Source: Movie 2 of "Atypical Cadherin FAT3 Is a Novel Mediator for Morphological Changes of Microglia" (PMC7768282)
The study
The authors culture the mouse microglial cell line BV2 in different media, and test what medium components, purine metabolism and the atypical cadherin FAT3 do to cell shape and gene expression. Hypoxanthine, a purine derivative, is one of the components tested.

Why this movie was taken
It is the hypoxanthine-treated half of a live-imaging pair; Movie 1 is the condition without hypoxanthine. BV2 cells were plated for 24 h, then switched to DMEM containing LPS and 15 µM hypoxanthine (LPS is given as 1.0 ng/µl in the methods but 1.0 µg/µl in the legend). The view is a single greyscale panel that looks like phase contrast, with no fluorescent marker, taken with a 20× objective. The paper states one frame per 15 min for 12 h, but the file has about 114 distinct images, more than that implies, so the exact timing is unsure. No clock or scale bar is visible in the first and last frames. In the analysis, shape was scored as the ratio of maximum to minimum Feret diameter.

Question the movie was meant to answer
How does the shape of individual BV2 cells behave over time when hypoxanthine is present, compared with when it is absent?

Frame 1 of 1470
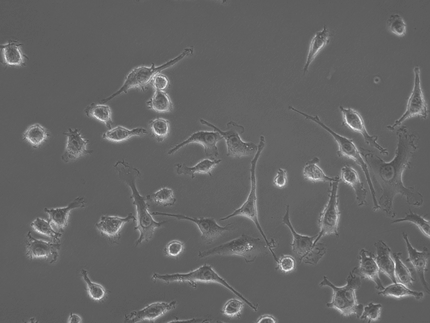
BV2 cells are an immortalised mouse microglial line, macrophage-like cells whose shape reflects a balance of forces. Actin polymerisation pushes out ruffles and lamellipodia, microtubules probably support the longer processes, adhesions hold the extended ends, and myosin contraction pulls the rear back in. LPS normally acts through TLR4 to drive inflammatory signalling, and in BV2 cells it has itself been reported to cause bipolar elongation (PMC5145874). Hypoxanthine can feed the purine salvage pathway through HPRT, raising IMP and then adenine and guanine nucleotides. The experiment asks whether supplying it alters how long a cell keeps an elongated shape, which could change because cells extend more often, retract less, or both.

At the start the population is already mixed. Several cells stretch two opposed thin processes several cell-body lengths long, while others stay compact, ringed with short spikes and ruffles, and one is very broad and flat with a clear nucleus. In the close-up, one cell spreads a thin, fan-like lamellipodium from a narrow stalk, which suggests active protrusion at one end. The few smooth, phase-bright round cells are weakly attached, and may be entering mitosis, freshly divided or dying. Cells are sparse enough to extend freely. One frame cannot show whether long shapes are stable or passing, nor separate an effect of hypoxanthine from one of LPS.

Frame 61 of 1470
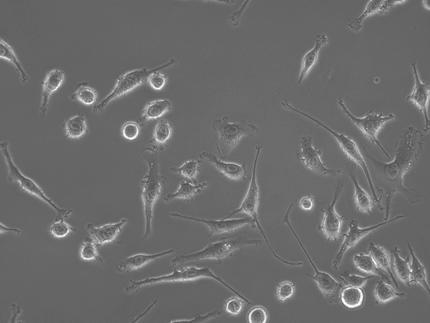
The population splits into cells that hold their long shape and cells that keep remodelling. Several of the most elongated cells keep both processes, including the pair of long bipolar cells in the middle and lower field. The middle one barely changes and the lower one even reaches slightly further at one end, so for them elongation already outlasts this interval. That fits stable end adhesions and little net retraction, though adhesion and contraction are not labelled.

Others gain length by different routes. A cell near the lower-right cluster moved its body away while its far tip stayed put, drawing out a thin trailing process, so slow rear release can lengthen a cell. The fan-bearing cell apparently withdrew its lamellipodium to a spike, then spread a new one and became slender again, which suggests renewed actin-driven protrusion.

Elongation is also reversible: a bipolar cell appears to have rounded up, and a spread polygonal cell became a large phase-bright sphere, probably mitotic, although neither has divided. Hypoxanthine's contribution still needs the untreated comparison.

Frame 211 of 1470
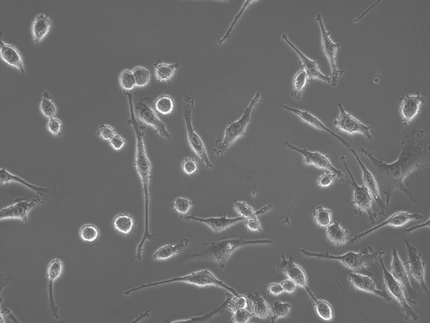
The cell cycle now explains much of the rounding: BV2 cells withdraw their processes, become phase-bright spheres and split. At least four spheres became touching pairs. Those daughters start out compact, and some then grow spikes or spread, so a low Feret ratio here often reflects mitosis rather than a lasting loss of polarity. Mitotic cells typically loosen adhesions and stiffen their actomyosin cortex.

Elongation continues alongside this. The fan-bearing cell left of centre narrowed and almost doubled its length, mainly by advancing its upper tip while its lower end also moved outward, consistent with protrusion at both poles. The lower bipolar cell kept its arms. The migrating cell's tail has thinned to a thread as its body left the field, supporting slow rear release.

One earlier reading needs correcting: the steep bipolar cell near the centre did not stay long. It drew in, rounded and apparently divided, leaving fragments of its process behind. Whether hypoxanthine alters either behaviour remains untested here.

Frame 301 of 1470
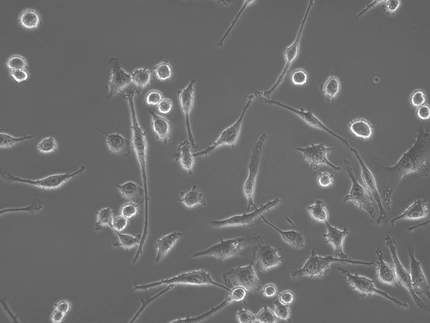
Division and shape change now run side by side: at least five cells rounded up or were already round, then split. Near the longest bipolar cell, two neighbouring spheres divided one after the other; the first pair has already flattened and sent out short processes while the second is still round. Re-adhesion probably follows soon after cytokinesis. The tailed cell at lower left withdrew its process before dividing, so elongation does not exempt a cell from mitosis.

Non-dividing cells differ in how long their shape lasts. The longest bipolar cell keeps almost its full length, though its upper tip splays and narrows, so a stable outline can hide active ends. In the upper right, a cell grew three arms, then lost one and became a long spindle, probably as competing protrusions resolved onto one axis. At left, a fan-bearing cell stretched out, then pulled back its leading tip and shortened.

These behaviours coexist under hypoxanthine; its effect remains unresolved without the untreated movie.

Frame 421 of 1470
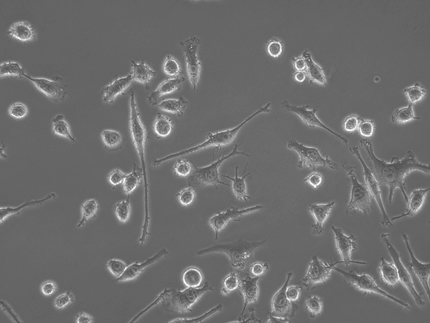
Mitosis now claims some of the longest cells. Two large bipolar cells, one above the centre and one near the lower edge, held their processes for much of the interval, then drew them in quickly and became phase-bright spheres. Neither has divided yet, so mitotic entry is likely but detachment remains possible.

Elongation can also be gained and then held. The central bipolar cell lengthened by about half early on, mostly by advancing its lower tip, and has kept that length, suggesting new end adhesions took the load. The longest cell persists but has pulled its lower tip back slightly.

Length can be lost without rounding: a central spindle flattened into a broad sheet, then grew branching arms, probably as spreading gave way to competing protrusions.

One correction: re-adhesion does not always follow cytokinesis quickly. The daughters beside the longest cell stayed round for most of this interval before flattening and elongating.

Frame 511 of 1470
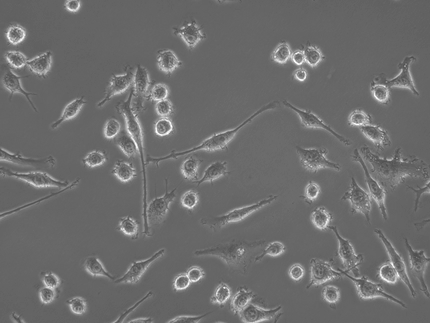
The cells continue to swap between shapes without becoming uniformly long. One suspected mitosis is confirmed: the large sphere near the lower edge split early, and its daughters remain round and touching. My mitotic reading of the sphere above the centre now looks wrong, because it apparently re-spread as a short spindle, then drew in again without dividing. Rounding therefore includes reversible detachment or contraction.

Polarity changes in both directions among cells that do not divide. A short-armed cell below the centre became a slender bipolar cell, while a spindle near the top stretched further, then collapsed into a compact, spiky form, probably as contraction overcame tip adhesion. The broad cell at right exchanged its thick arms for a ruffled sheet, consistent with more widespread actin protrusion.

The central bipolar cell holds its length. The longest cell does too, although its upper end now branches and its lower tip retreats slightly, so persistence includes active remodelling.

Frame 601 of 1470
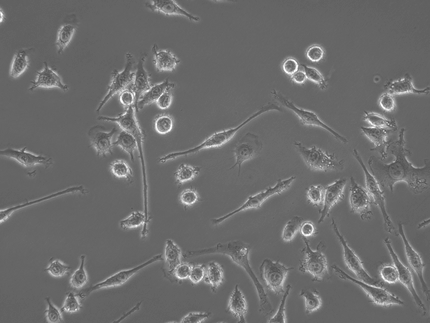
Individual cells now lengthen by separate steps at their two ends. The bipolar cell at lower left keeps its upper tip nearly in place while its lower tip advances, lengthening it by about half early on, and it then holds that length. That suggests new adhesions captured the protrusion. The slender cell below the centre instead reaches out at both ends, lengthening by about half in one 15-minute step, then draws in only its lower tip and keeps the ground gained at the upper one. Extension followed by rear release moves it along, so part of its peak length was transient.

Spread cells also regain an axis. The flat cell in the lower centre becomes long and curved with two opposed arms, and the ruffled sheet at right resolves back into thick arms, probably as protrusion became restricted to fewer sites.

The longest cell keeps its long lower process but remodels its upper end, gaining a side arm. The central bipolar cell pulls its lower tip back slightly. The lower-edge daughters remain round and touching, showing again that re-spreading can be slow.

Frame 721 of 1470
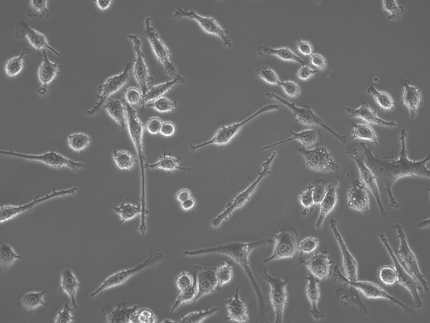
Length now behaves as something cells repeatedly lose and rebuild. The slender cell below the centre shortened by about a third, spread a thin lamellipodium at its upper end, partly drew that back, then recovered its length. Its bipolar axis survived this cycle, so polarity probably outlasts any single protrusion.

The central bipolar cell shows a slower loss: its upper tip stays put while its lower tip retreats step by step, costing over a quarter of its length. Its earlier gain was therefore long-lived but not permanent, probably because adhesion at that end is yielding to contraction. The flat cell beside it took another route. It first dragged its tail along, then migrated on from a tail tip that stayed fixed, drawing out a thin trailing process.

The curved cell kept both arms and added a third. The longest cell lost its side arm but kept its lower process. Division continues: in the compact group above the centre two large spheres split one after the other, one of them possibly the cell that had rounded and re-spread earlier. Two isolated cells near the centre stayed or became round, then split late.

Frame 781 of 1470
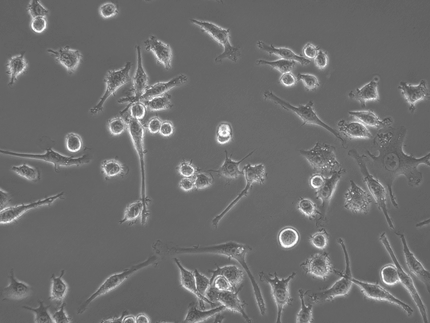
Mitotic rounding probably now ends the central bipolar cell's long-lived elongation. It drew in both processes, became a phase-bright sphere, then took on a two-lobed form that suggests cleavage, though the lobes overlap too much to be sure. Its earlier step-by-step retreat, which I put down to a failing end adhesion, may instead have been the start of pre-mitotic withdrawal. The polygonal cell touching the curved cell's third arm also rounded into a large sphere but has not divided, and the curved cell lost that arm while its opposite one reached further out.

The slender cell shows contraction without rounding. Its upper tip first advanced, then pulled back into a compact, ruffled head, while its lower tip stayed almost fixed on a thin process. Net shortening was about a fifth, so probably only one end lost its hold. The tailed cell beside it apparently recoiled toward its anchored tail, then re-spread with several arms.

The longest cell keeps its lower process, with only slight tip retreat.

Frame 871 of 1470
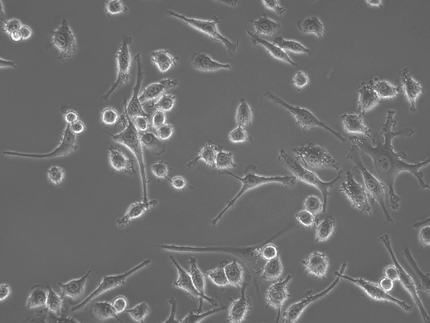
Division and anchored remodelling now dominate. The central bipolar cell did divide, as its two-lobed form suggested: one daughter spreads into a short spindle while the other stays compact, so its long shape was not passed on directly. The large isolated sphere, the sphere between the long cells at lower right, and the one beside the left-hand tailed cell also split. Most of their daughters remain round, and those of the isolated sphere appear to be re-spreading unequally.

The slender cell rebuilds length around its fixed lower tip. Its ruffled head quickly forms two arms, one extending far to become the longest, so adhesion at one end probably lets protrusion restart elsewhere. The curved cell pushes its left arm further out at first, then pulls that tip back by more than it gained. Meanwhile it thins and withdraws its lower arm and sends out a fine new process, turning its axis; its left arm persists, but its tip adhesion slips. The broad cell's sheet resolves into narrow, branched arms.

The longest cell's lower process now appears noticeably shorter, although a neighbour obscures its tip.

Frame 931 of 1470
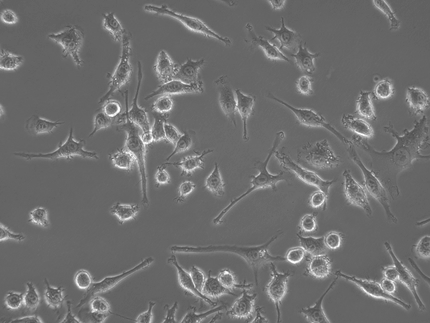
Re-adhesion is the main change: several recently divided cells flatten and regain arms. The sister pair on the left-hand tailed cell spreads into two flat bodies joined by a narrow bridge, then separates, and rounded cells packed beside the longest cell become spiky and then polygonal. The compact and spindle-shaped pair near the centre both elongate end to end, then shorten and lie side by side with thin tails. If they are sisters, division delays elongation without preventing it.

Mitotic entry probably continues, as a spread cell at lower left and another at upper right draw in and become phase-bright spheres.

The slender cell keeps its lower tip anchored while losing one arm and extending another far upward, so adhesion there outlasts several changes of leading edge. The curved cell retracts its fine process, and the broad cell's branches give way to a wider sheet.

A neighbour's departure exposes the longest cell's lower tip, supporting the earlier shortening; retraction has largely paused.

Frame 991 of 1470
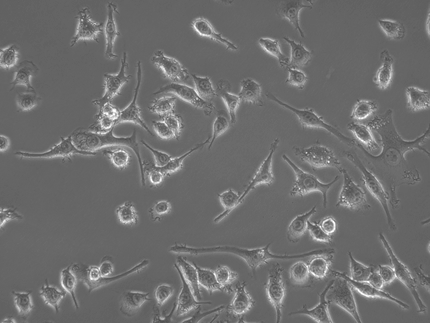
The longest cell now turns its axis instead of rounding. It stays upright at first, then its body moves sharply toward the left-hand tailed cell while its lower process trails behind, bent at an elbow. The lower tip shortens only modestly, so adhesion there probably still resists the pull of the moving body; the pause in its retraction was temporary.

The curved cell keeps its left arm, loses its upward and downward branches and extends a long opposite arm, growing by about half, consistent with protrusion concentrating on one axis. The slender cell also resolves to a straight spindle around its anchored lower tip. In contrast, the long spindle near the top withdraws one end into a rounded head and loses nearly half its length, while its other tip barely moves.

The lower-left sphere divided, but the upper-right one apparently re-spread without dividing, so my mitotic reading of it was probably wrong.

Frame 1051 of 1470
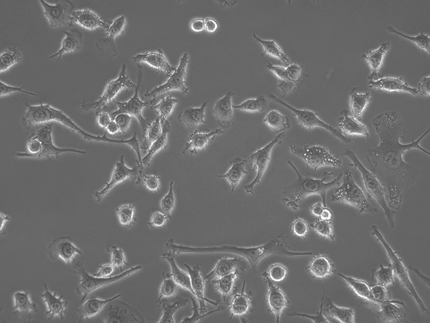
Migration against an anchored rear now lengthens the longest cell instead of rotating it. Its body advances past the left-hand tailed cell, and the part behind it is drawn into a thin process that still runs back to the elbow. The stretch beyond the elbow shortens, so the tip is slipping while adhesion near the elbow probably takes up the load.

The slender cell shows the opposite outcome. It first stretches further between its ends, then its long-anchored lower tip lets go and it loses about half its length. Tension probably exceeded that adhesion at last, which makes even this anchor temporary.

The spindle near the top rounds fully and then splits into two touching spheres, so the one-ended withdrawal I contrasted with elongation was probably pre-mitotic.

Meanwhile the compact cells packed beside the longest cell's former position flatten and become spindles. The curved cell keeps its left arm, but its right one thins and shortens.

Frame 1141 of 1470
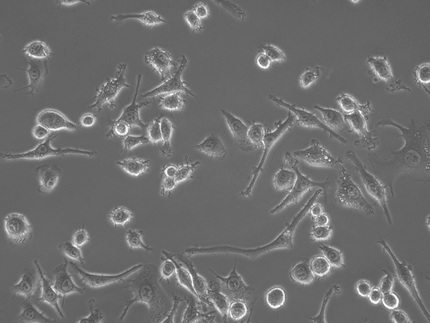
The longest cell finally loses its length, by losing its rear. Its front first reaches on around the left-hand tailed cell, then draws back, while the process still runs to the elbow. Then, within one 15-minute step, the whole process disappears, leaving a smooth, phase-bright oval with a short tail. The body hardly recoils toward the elbow, so the rear adhesions probably gave way rather than the front. Its smooth rounding suggests mitotic entry, but simple detachment and contraction remain possible.

Other cells gain or keep length. After losing its old anchor, the slender cell stays short at first, then apparently sends out a new lower arm and regains most of its former length, so loss of one adhesion did not end its elongation. The left-hand tailed cell extends to about a third longer and holds it. The curved cell briefly shortens as its left tip slips and the arm opposite fades, then recovers by growing an arm upward. Three straight spindles toward the right barely change.

Division continues: a sphere at lower right apparently splits late, and of the sister pair near the top, one re-spreads while the other stays round. Sisters therefore can differ in how soon they re-adhere.

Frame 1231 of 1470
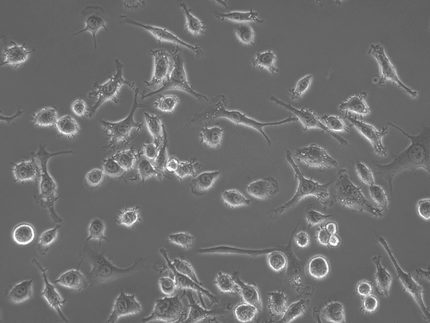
The longest cell's collapse was mitotic rounding: its smooth oval soon splits into two touching spheres, which stay round for a while before growing spikes. Its rear may therefore have been released as part of pre-mitotic withdrawal. One of the straight spindles at right probably divides too, since two short ovals now lie along its former axis, though its rounding is not seen.

Other long cells turn by protruding sideways. The left-hand tailed cell first keeps both arms, then bulges from its flank. Its body quickly moves off at right angles, trailing a T-shaped remnant of the old axis, and a new front tip makes it long again. The curved cell likewise moves its body away while its left arm stays in place and its upward arm thins. Actin protrusion probably shifts to a new side before old adhesions release, so elongation survives the turn.

The slender cell instead withdraws most of its newly grown lower arm and spreads a fan at its opposite end. Two straight spindles at right still barely change.

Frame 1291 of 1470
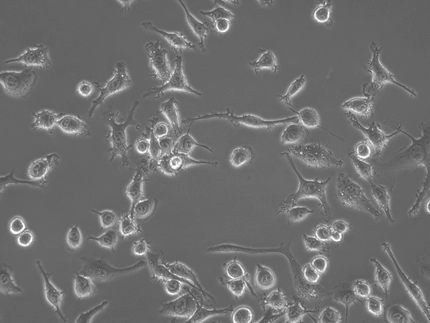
Long shape is now being lost, sharpened and rebuilt in neighbouring cells. The fan-bearing cell near the centre gives up its sheet and side arm and becomes a slender spindle of similar total length, probably as actin protrusion narrows onto one axis. The straight spindle at its right end keeps its shape at first, then gathers its body into a smooth, rounded form with thin threads toward its old tips. That suggests contraction while the tips still hold, possibly early mitotic rounding.

The curved cell loses its upward arm but keeps its left one, pulling that tip in slightly. The long lower-right spindle barely changes.

Two spheres divide, the lower-left one first. The paired ovals at right become short spindles along the same axis, supporting my inferred division and suggesting that daughters can regain polarity soon.

The central cluster loosens as cells migrate into free space. A bright sphere overlies a spread cell there, which could be engulfment or simple overlap.

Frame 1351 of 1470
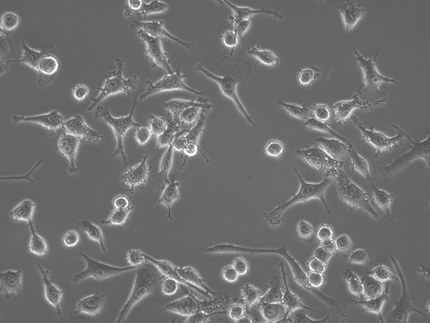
The spindle near the centre apparently loses its polarity and then rebuilds it on a new axis. Within a single 15-minute step both tips let go and it spreads into a broad, ruffled cell nearby. Next it becomes a diagonal spindle, about a quarter shorter, with a thin sheet still at one flank. Actin protrusion probably spread around the edge before concentrating at two poles again, so a cell can regain elongation without dividing.

The rounded cell beside the spindle's old right end apparently does divide. Two short spindles now lie end to end where it stood, along its former axis, and each grows an arm outward along that line. The threads left toward its old tips may have guided this, so daughters can take over their mother's axis within about half an hour.

The curved cell keeps its left arm anchored while its broad lower sheet narrows and reaches further down. The long lower-right spindle loses its stability late, bending and broadening at its lower end.

Division continues: a large sphere in the lower centre splits late, and the lower-left daughters re-adhere, still joined by a thin strand. The broad cell at upper left contracts to an oval, then a bright sphere, probably entering mitosis.

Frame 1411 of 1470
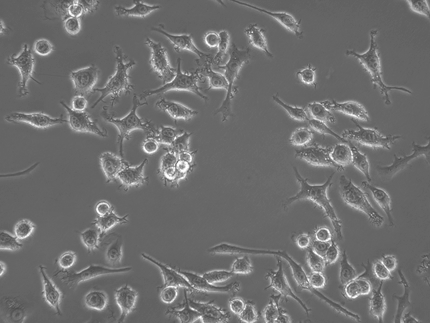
Arms redirect the cell axis while contact is kept elsewhere. The curved cell holds its left arm in place as its lower sheet narrows into a long, thin process, so it is longer again, probably through renewed protrusion against a firm anchor. The three-armed cell above it keeps its two upper tips, gives up its left arm and extends a long one downward. Elsewhere, a spiky cell left of centre stretches into a spindle, then becomes compact again without dividing.

Re-adhesion after division is uneven. In the lower-centre pair, one sister flattens into a spindle before the other loses its round form, while the strand-linked lower-left sisters round up again. A large sphere at lower right splits late.

One correction: the bright upper-left sphere apparently re-flattened into a single polygonal cell, so my mitotic reading was probably wrong. The isolated central sphere also spreads, so rounding alone does not predict division.

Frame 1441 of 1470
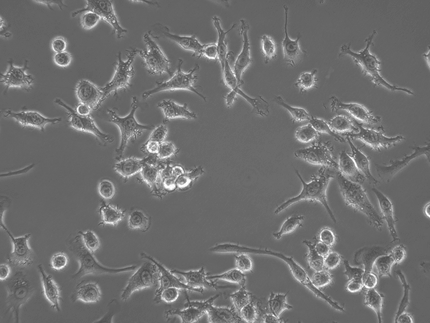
Existing adhesions now hold some cells in shape while neighbours reposition their protrusions. The curved cell is still the longest: its left tip stays fixed, its body slides toward the lower process, and that tip draws in by only about a tenth of total length, so elongation survives despite some retraction. The three-armed cell above it swings back, regrowing a long left arm while its lower arm thins and shortens. At lower left, a spindle keeps its right tip anchored but spreads a broad sheet at the other end, probably through wider actin protrusion there. A star-shaped cell beside the central cluster keeps its arms almost unchanged.

Division continues: an isolated upper-left sphere apparently becomes a touching pair. At lower right, one recently divided sister flattens while the other stays round. A large sphere in the right-hand group seems instead to have re-spread without dividing.

Long, branched and round cells therefore still coexist under hypoxanthine near the movie's end; its effect needs the untreated comparison.

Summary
BV2 cells keep changing shape as protrusion, adhesion, contraction and the cell cycle compete. Times are frame numbers; each image is held for 30 frames, giving 49 images, so 30 frames are 15 min and the movie spans 12 h as the paper states. At frame 1 long, flat, spiky and round cells already coexist. The longest cell forms by 211 as protrusion at both ends stretches a fan-bearing cell. It then keeps a long process, with slow tip slippage, until it loses its rear in one 15-minute step between 1111 and 1141, and divides by 1171. The central bipolar cell lengthens by 361, shortens by 721 and divides by 811. Non-dividing cells lose and rebuild length: the slender cell swaps arms around an anchored tip until about 1021, loses that anchor, and is apparently long again by 1141. The curved cell is still long at 1441; its left tip advances until 841, then draws in by stages. Mitosis repeatedly resets cells to compact daughters, which re-adhere at different rates, and the field becomes more crowded. Adhesion and contraction are inferred, not labelled.

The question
Partly answered. With hypoxanthine present, individual cells can stay elongated for hours while their ends remodel, but no uniform or permanent elongation develops. The longest cell stays long from 211 to 1111, about 7.5 h. The central bipolar cell (361–721, about 3 h) and the lower-right spindle (at least 1051–1321) also persist. Other cells shorten and rebuild (601–871, 1051–1141, 1291–1351), and round, branched and long cells coexist at 1441. In the first 7.75 h of Movie 1, without hypoxanthine, long cells, divisions and branched cells also occur. One cell there keeps a long arm anchored for over 2 h (451–721) while its front swings, and another keeps a long process from about 421 to 751. Long, persistent shapes are therefore not unique to hypoxanthine. Whether it raises their frequency or duration is not settled by these single fields: touching cells prevent reliable automatic Feret ratios, LPS alone is reported to elongate BV2 cells (PMC5145874), and there is no pre-treatment baseline. Tracked Feret ratios from several fields of each condition, with mitotic cells separated, would be needed.

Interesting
1. Division resets shape, and sisters recover unequally (871, 1141, 1411). Proliferation rate could therefore shift average Feret ratios independently of polarity. The reset is not always total: two straight right-hand spindles were replaced by paired short cells along the old axis (1201, 1321). I am confident about the reset, moderately about sister differences and axis inheritance. Track lineages with a FUCCI reporter in both media, and repeat with cell-cycle arrest.

2. Some tips outlast several changes of leading edge, then release abruptly (slender cell, anchored about 571–1021; longest cell, 1111–1141). A similar anchored arm appears without hypoxanthine, so this may be general BV2 behaviour. Elongation may depend on delayed release as much as on protrusion. The behaviour is clear, its mechanism a guess, and the longest cell's release may be pre-mitotic. Image paxillin and actin, inhibit ROCK or myosin, and compare FAT3-depleted cells.

3. The broad right-hand cell and the flat cell that became the curved cell change shape repeatedly without an observed division, while many neighbours divide. They could be cell-cycle-arrested, polyploid or strongly LPS-activated. Confidence is low to moderate: there are few such cells, and tracking has gaps. Measure DNA content, EdU uptake and p21, with and without LPS and hypoxanthine.

